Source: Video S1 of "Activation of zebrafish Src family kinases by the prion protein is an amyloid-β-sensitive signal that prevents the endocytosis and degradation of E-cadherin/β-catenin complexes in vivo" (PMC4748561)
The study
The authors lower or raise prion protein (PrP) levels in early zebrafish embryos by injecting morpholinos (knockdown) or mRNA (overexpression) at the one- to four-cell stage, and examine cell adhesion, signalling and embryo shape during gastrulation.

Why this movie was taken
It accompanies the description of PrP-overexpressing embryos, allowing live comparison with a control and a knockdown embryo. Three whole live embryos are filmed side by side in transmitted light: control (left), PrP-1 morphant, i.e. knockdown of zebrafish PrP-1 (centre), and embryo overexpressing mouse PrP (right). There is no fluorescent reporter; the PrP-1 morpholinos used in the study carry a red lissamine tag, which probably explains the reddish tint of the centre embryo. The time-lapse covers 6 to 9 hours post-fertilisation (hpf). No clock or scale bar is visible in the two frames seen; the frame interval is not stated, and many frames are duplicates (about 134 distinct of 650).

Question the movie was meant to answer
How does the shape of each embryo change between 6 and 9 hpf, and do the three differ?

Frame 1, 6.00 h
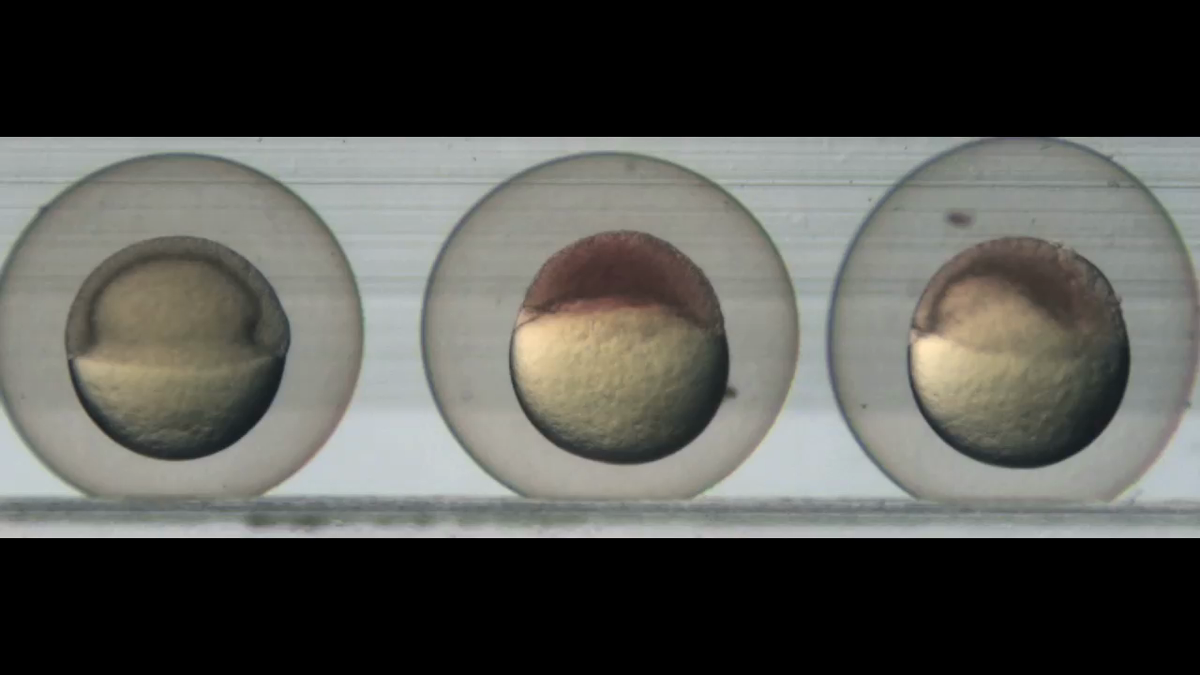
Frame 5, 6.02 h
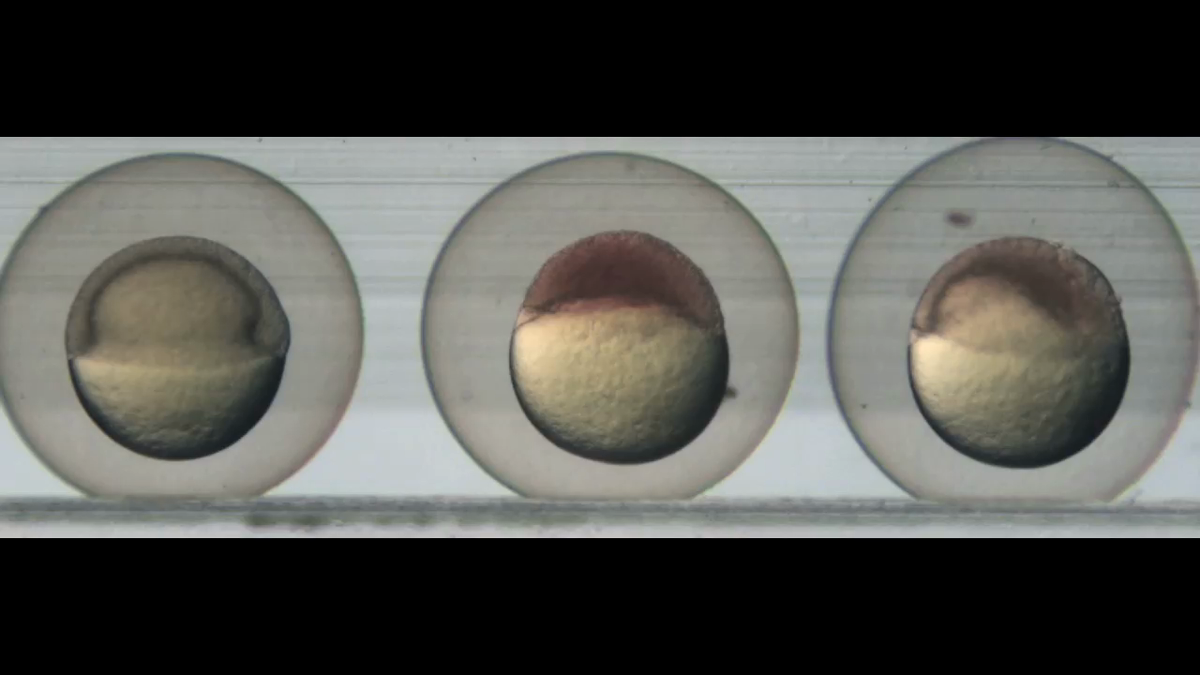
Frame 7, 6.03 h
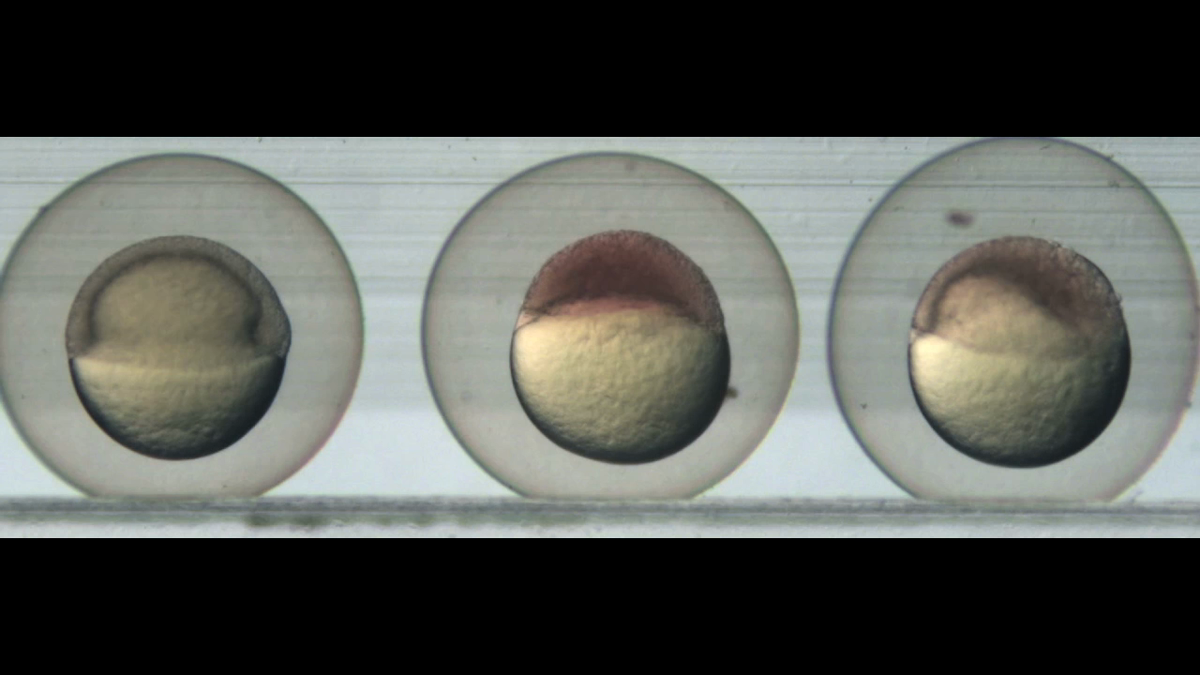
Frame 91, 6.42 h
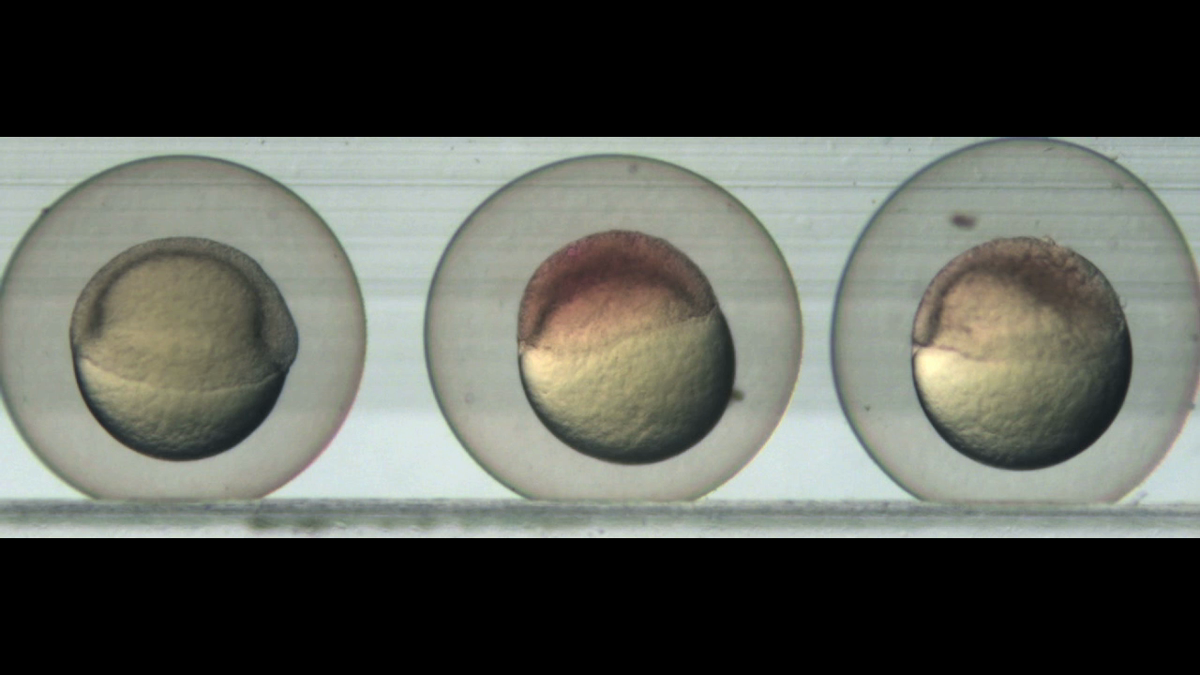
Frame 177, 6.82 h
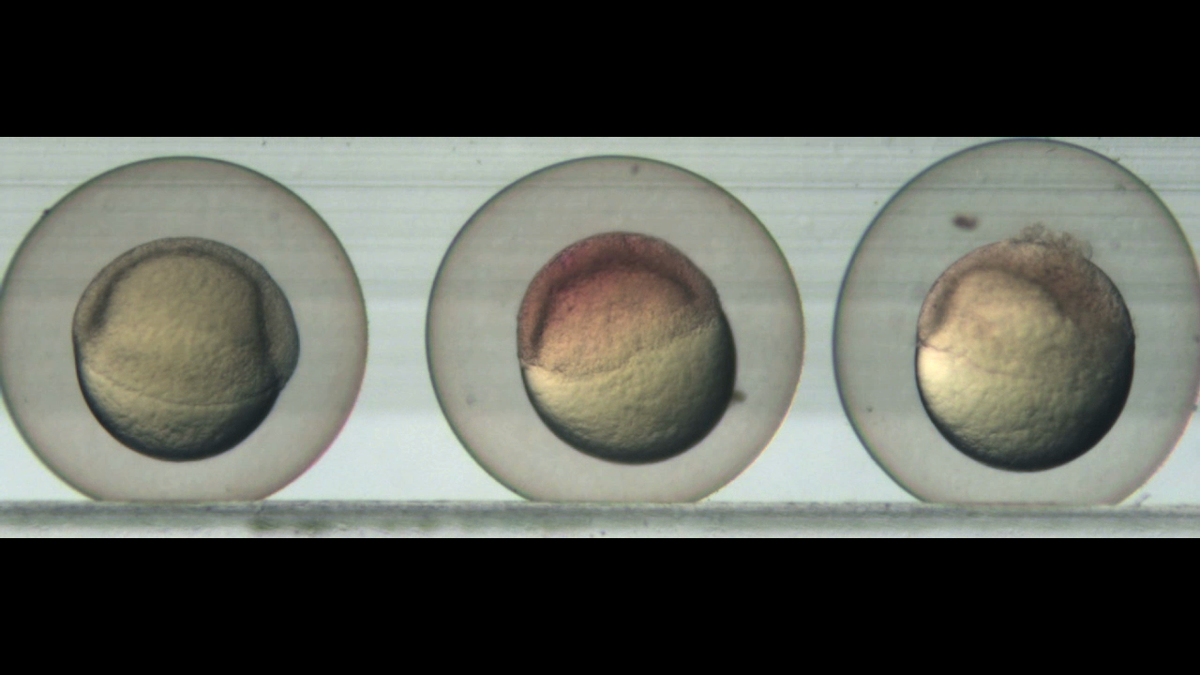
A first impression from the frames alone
The morphant's lag looks roughly constant, so epiboly may start late and then run at a near-normal pace. At the start the morphant has a thick cap over a shallow yolk dome, which a normal embryo shows at about 4 hpf. It domes within about half an hour and covers roughly two thirds of the yolk at 9.00 h, a stage normal embryos reach at about 7 to 7.5 hpf. Both points give a lag of about 1.5 to 2 h. That weakens the notes' reading of continuously slow epiboly. PrP-1 loss may delay the onset of doming, or this embryo may simply be younger or generally retarded. A pure offset would not need an adhesion defect that slows intercalation.

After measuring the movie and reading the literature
"Arrested" prion-protein knockdown embryo is late, not stopped
In this movie the one fish embryo with reduced prion protein does not stop between 6 and 9 hours: its cells keep spreading over the yolk, roughly 1.3 to 1.8 hours behind the one control embryo, and the film cannot tell a late start at normal speed from a late start with slightly slower spreading.

This rests on one morphant and one control, and the tests that would settle the claim (clutch-mates, control morpholino, an independent stage marker, frames before 6 h) cannot be run here.

Epiboly spreads the zebrafish blastoderm over the yolk, starting with doming, when the yolk bulges up and the cap thins. The source paper scores PrP-1 morphants as "arrested" at fixed times of 6-7.5 hpf. The first reader proposed that this embryo is late by a fixed amount.

The lateness is seen. At 6.05 h the morphant's cap is about 65 px thick against about 22 in the control, and reaches 22 near 7.3-7.5 h, some 1.3-1.5 h late. Thinning takes longer than the half hour stated. Coverage rises throughout, so the embryo is not arrested in this window. A plane fit gives 33% to 54% coverage, below the stated two thirds.

To compare pace I used the uncovered arc of the outline, unaffected by in-plane rotation and read by eye. The outer edge goes from 172 to 61 degrees in the control and 215 to 133 in the morphant. Its lag is 1.3, 1.3, 1.5 and 1.6 h between 7.5 and 9 h; the deep edge gives 1.8, 1.8 and 1.6 h. Matched-speed ratios are 0.77 (0.51-1.14) and 1.32 (0.54-2.77). Against a fixed offset, outer-edge lag grows in 73-100% of resamples, depending on assumed error and bias. A late start with mild slowing is therefore at least as likely as a pure offset.

The morphant margin also tilts, from 11 to 40 degrees, its left edge advancing while the right makes no net progress. I first took this as one-sided slowing. A further test did not support certainty: yolk drift differs by sector from about 1.5 to 32 degrees, while debris beside the yolk hardly moves. Turning or non-rigid yolk movement could account for most of the tilt. The deep/outer gap is present in the control too.

The cause is untested. A constant lag would not exclude weak adhesion, because doming itself needs cell rearrangement (inference). A later study did not reproduce the arrest or the E-cadherin change with 5 ng morpholino, though it considered the original rescue controls robust.

Delayed epiboly after adhesion loss is known, and delayed onset has been raised for MZspg. What remains new is small: one filmed PrP-1 morphant, of the kind scored as arrested, is still spreading. It is a caution about fixed-time scoring, not a mechanism.

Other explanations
The first two are the versions inside the best explanation.
1. Pure offset (younger or generally retarded). For: cap and both edges give similar lags; deep speed not lower. Against: outer lag tends to grow; margin tilt; no shield as clear as the control's was seen at matched coverage, though dorsal may face away. About 30%.
2. Late start plus mild slowing. For: outer ratio 0.77, growth +0.25 h/h. Against: intervals mostly include no slowing; deep edge shows none. About 45%.
3. Continuous strong slowing without a late start. Against: quick thinning between 6 and 7.3 h; conditions before 6 h unseen. About 15%.
4. Complete arrest during 6-9 h. Against: coverage rises throughout. Under 3%; later arrest untested.
5. Viewing geometry producing the lag. Against: cap thickness gives the same lag; a part in percentages is possible. About 7%.

Separate question, one-sided slowing of the margin: about 45%. My earlier rotation correction of 17 deg does not hold. The sectors disagree (about -1.5 to -32 deg), so turning of the embryo or non-rigid yolk movement may explain most of the tilt. The deep/outer gap is not diagnostic, since the control shows one of 20-25 deg.

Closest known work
Nearest: PMC4748561 (source; passages and five figures opened): same morphant, fixed-time "arrest". What is left as new is only a time course of one such embryo showing continued spreading with a lag.
PMC3729945 (passages opened): same group, morphants scored at 6 hpf as arrest; no time course in those passages.
PMC8216189 (passages opened): could not reproduce prp1-morphant gastrulation arrest or E-cadherin change at 5 ng; non-specific morpholino effects at higher doses. It also says the original rescue controls make off-target effects unlikely there.
PMC4207017 (passages opened): review; arrest and partial mRNA rescue.
PMC10912589 (passages opened): MZvgll4a, required at doming, E-cadherin/beta-catenin change, delayed and slower epiboly; different gene.
PMC3744077 (passages opened): E-cadherin loss described as severe epiboly delay; delayed onset raised as one explanation for MZspg. Closest idea; different gene.
PMC2853574 (passages opened): Chp morphants, delayed epiboly, E-cadherin mislocalised.
PMC3798184 (one passage opened): ethanol slows epiboly.

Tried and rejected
Correcting left and right margin speeds by a single 17 deg yolk rotation: withdrawn, because sectors give about -1.5 to -32 deg and debris gives about zero. One-sided margin failure as an established result: withdrawn. Plane fit as a control reference: too uncertain late. Automated edges mixed deep and outer margins, so edges were re-read by eye. Deep/outer gap as a morphant defect: rejected, present in the control. Supplementary images and the 2009 paper unavailable.

